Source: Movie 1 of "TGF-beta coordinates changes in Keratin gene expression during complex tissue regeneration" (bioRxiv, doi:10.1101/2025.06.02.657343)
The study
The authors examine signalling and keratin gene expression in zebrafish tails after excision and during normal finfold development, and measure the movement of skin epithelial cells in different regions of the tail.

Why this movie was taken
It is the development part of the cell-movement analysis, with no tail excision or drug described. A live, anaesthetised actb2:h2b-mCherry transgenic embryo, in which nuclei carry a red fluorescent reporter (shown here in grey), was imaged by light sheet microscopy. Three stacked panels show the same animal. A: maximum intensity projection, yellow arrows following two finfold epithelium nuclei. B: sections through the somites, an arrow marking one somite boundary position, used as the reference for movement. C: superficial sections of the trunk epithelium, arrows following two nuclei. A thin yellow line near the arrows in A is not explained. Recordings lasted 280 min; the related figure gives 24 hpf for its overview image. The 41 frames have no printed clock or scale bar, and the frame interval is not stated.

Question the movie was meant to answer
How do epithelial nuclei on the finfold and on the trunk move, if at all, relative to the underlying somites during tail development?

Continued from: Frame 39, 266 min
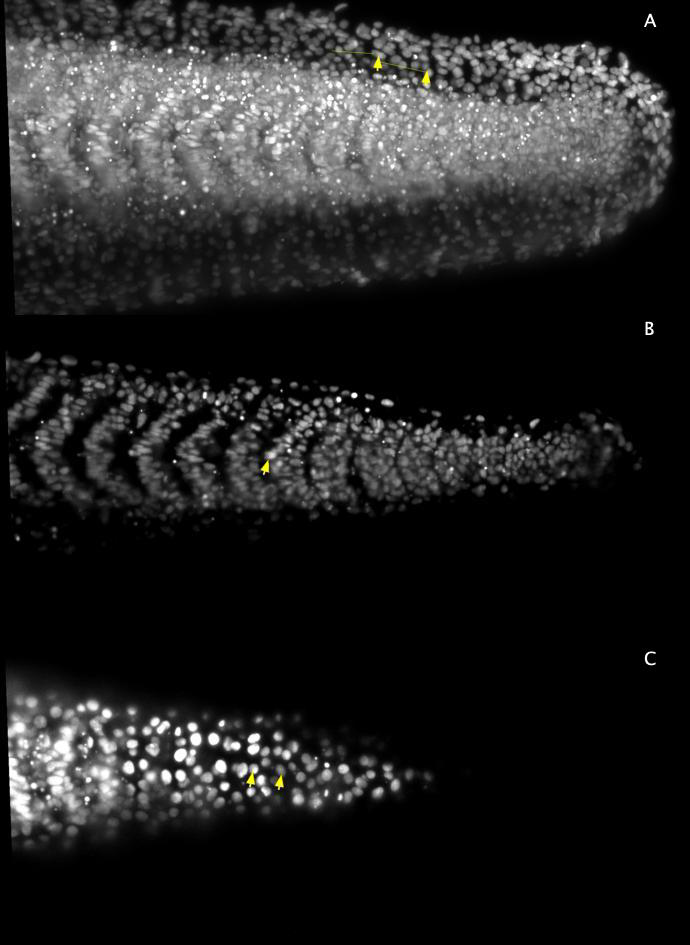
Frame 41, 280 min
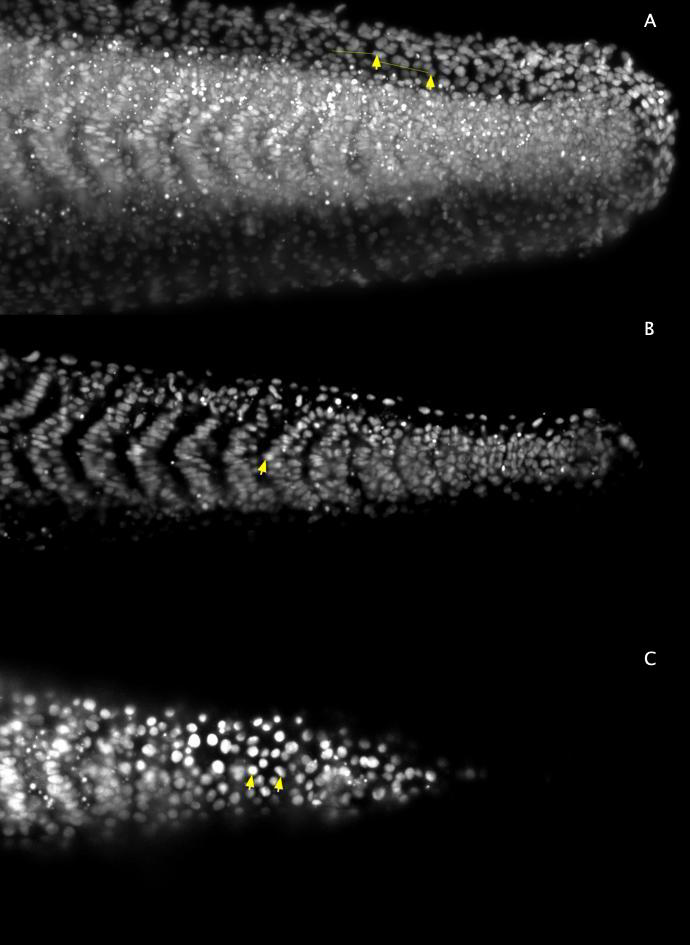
The finfold epithelium gains only a little on the mesoderm in this last interval, and unevenly. Its tailward tracked nucleus advances just under half a nuclear width while its partner holds still or slips back slightly, restoring the spacing the pair had before the partner's step around 245-252 min. The somite boundary slips about a third of a width headward. The trunk pair stays in place, so its small gain comes from mesoderm shifting beneath it.

Over the whole recording the difference is clearer. The trunk pair began about four and six nuclear widths headward of the boundary and now straddles it, whereas the finfold pair lies eleven to sixteen widths tailward, having gained nearly twice as much. Both skin regions therefore slide tailward relative to the somites, the finfold farther. Drag by the lengthening tail probably contributes, but active migration remains possible, and uneven axial stretching adds a little: the cleft through the nucleus-poor gap drifted about three widths headward against four for the marked boundary.

Trunk chevrons persist. The boundary that appeared by 196 min is still visible, but none is clear between it and the tailbud. The changed section depth leaves further segmentation unresolved.

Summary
The tail grows as a mesodermal core with a skin that is not locked to it. Over 280 min the axis straightened and the tip advanced about eight nuclear widths. The marked somite boundary drifted about four widths headward in the images, the finfold nuclei moved about five tailward, and the trunk nuclei only about one. The early difference was within tracking error (0-42 min). By 77 min both skin regions were clearly shifting, and from 112 min the finfold usually led. Single-arrow jumps partly reflect imprecise marking.

Segmentation ran on beneath: clefts became visible one after another tailward, through the nucleus-poor gap by about 42-49 min and then beyond it at about 84-98, 133-140 and 182-196 min, roughly one per 45-50 min. Zebrafish make 31 somite pairs between about 10 and 24 h, at a strongly temperature-dependent pace [PMC8821593], averaging under 30 min each, so this is slow; cool imaging or late-stage slowing could explain it, and changing section depth blurs each time. Trunk somites became clear chevrons by 231-280 min, probably as muscle precursors lengthened. The finfold also broadened, probably by outgrowth, though the changing view may contribute. Nuclear tracks cannot separate drag by the growing tail from active migration.

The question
Partly answered. Both skin regions moved tailward relative to the marked somite boundary, by nine to ten nuclear widths in the finfold and about five on the trunk. Comparing 0 with 280 min shows this best; 147 and 196 min show it building steadily. Trunk nuclei nearly held their position while mesoderm shifted headward beneath them.

The finfold pair lay tailward of the reference from the start, so some of its lead could be axial stretching. Against the nearer cleft through the nucleus-poor gap it still gained about eight widths, passing it by 196 min, so stretching explains only a small part. Active movement is plausible: in younger zebrafish embryos, epidermal cells forming the fin fold change shape and neighbours, and new cells move in at its base [PMC5773182]. Four nuclei in one animal, changing sections and image rotation limit the size estimate; the cause remains unknown.

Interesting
1. The finfold pair kept nearly constant spacing while travelling (0-280 min), suggesting that this patch moves as a coherent sheet. Confidence is moderate, with only two nuclei. Tracking many nuclei with a membrane label, then cutting the sheet ahead of or behind the patch, could distinguish pulling from migration.

2. Mesoderm between the marked boundary and the nucleus-poor gap lengthened by roughly a tenth by 147 min, and narrow, transversely stacked nuclei line the tail midline, already visible by 21-77 min. These could be notochord cells whose stacking and swelling extend the axis. Confidence is low, because depth changed. A notochord reporter would identify them; local ablation would test whether skin sliding depends on them.

3. Skin cells divided while the sheet slid: condensed nuclei became plates and then paired bodies at 56-63, 98-112 and twice at 196-210 min, with another probable case at 245-252 min. Confidence that these are mitoses is high, but sections miss many cells, so no rate follows. Division could supply cells to the spreading skin; blocking the cell cycle and repeating the tracking would test whether sliding needs it.

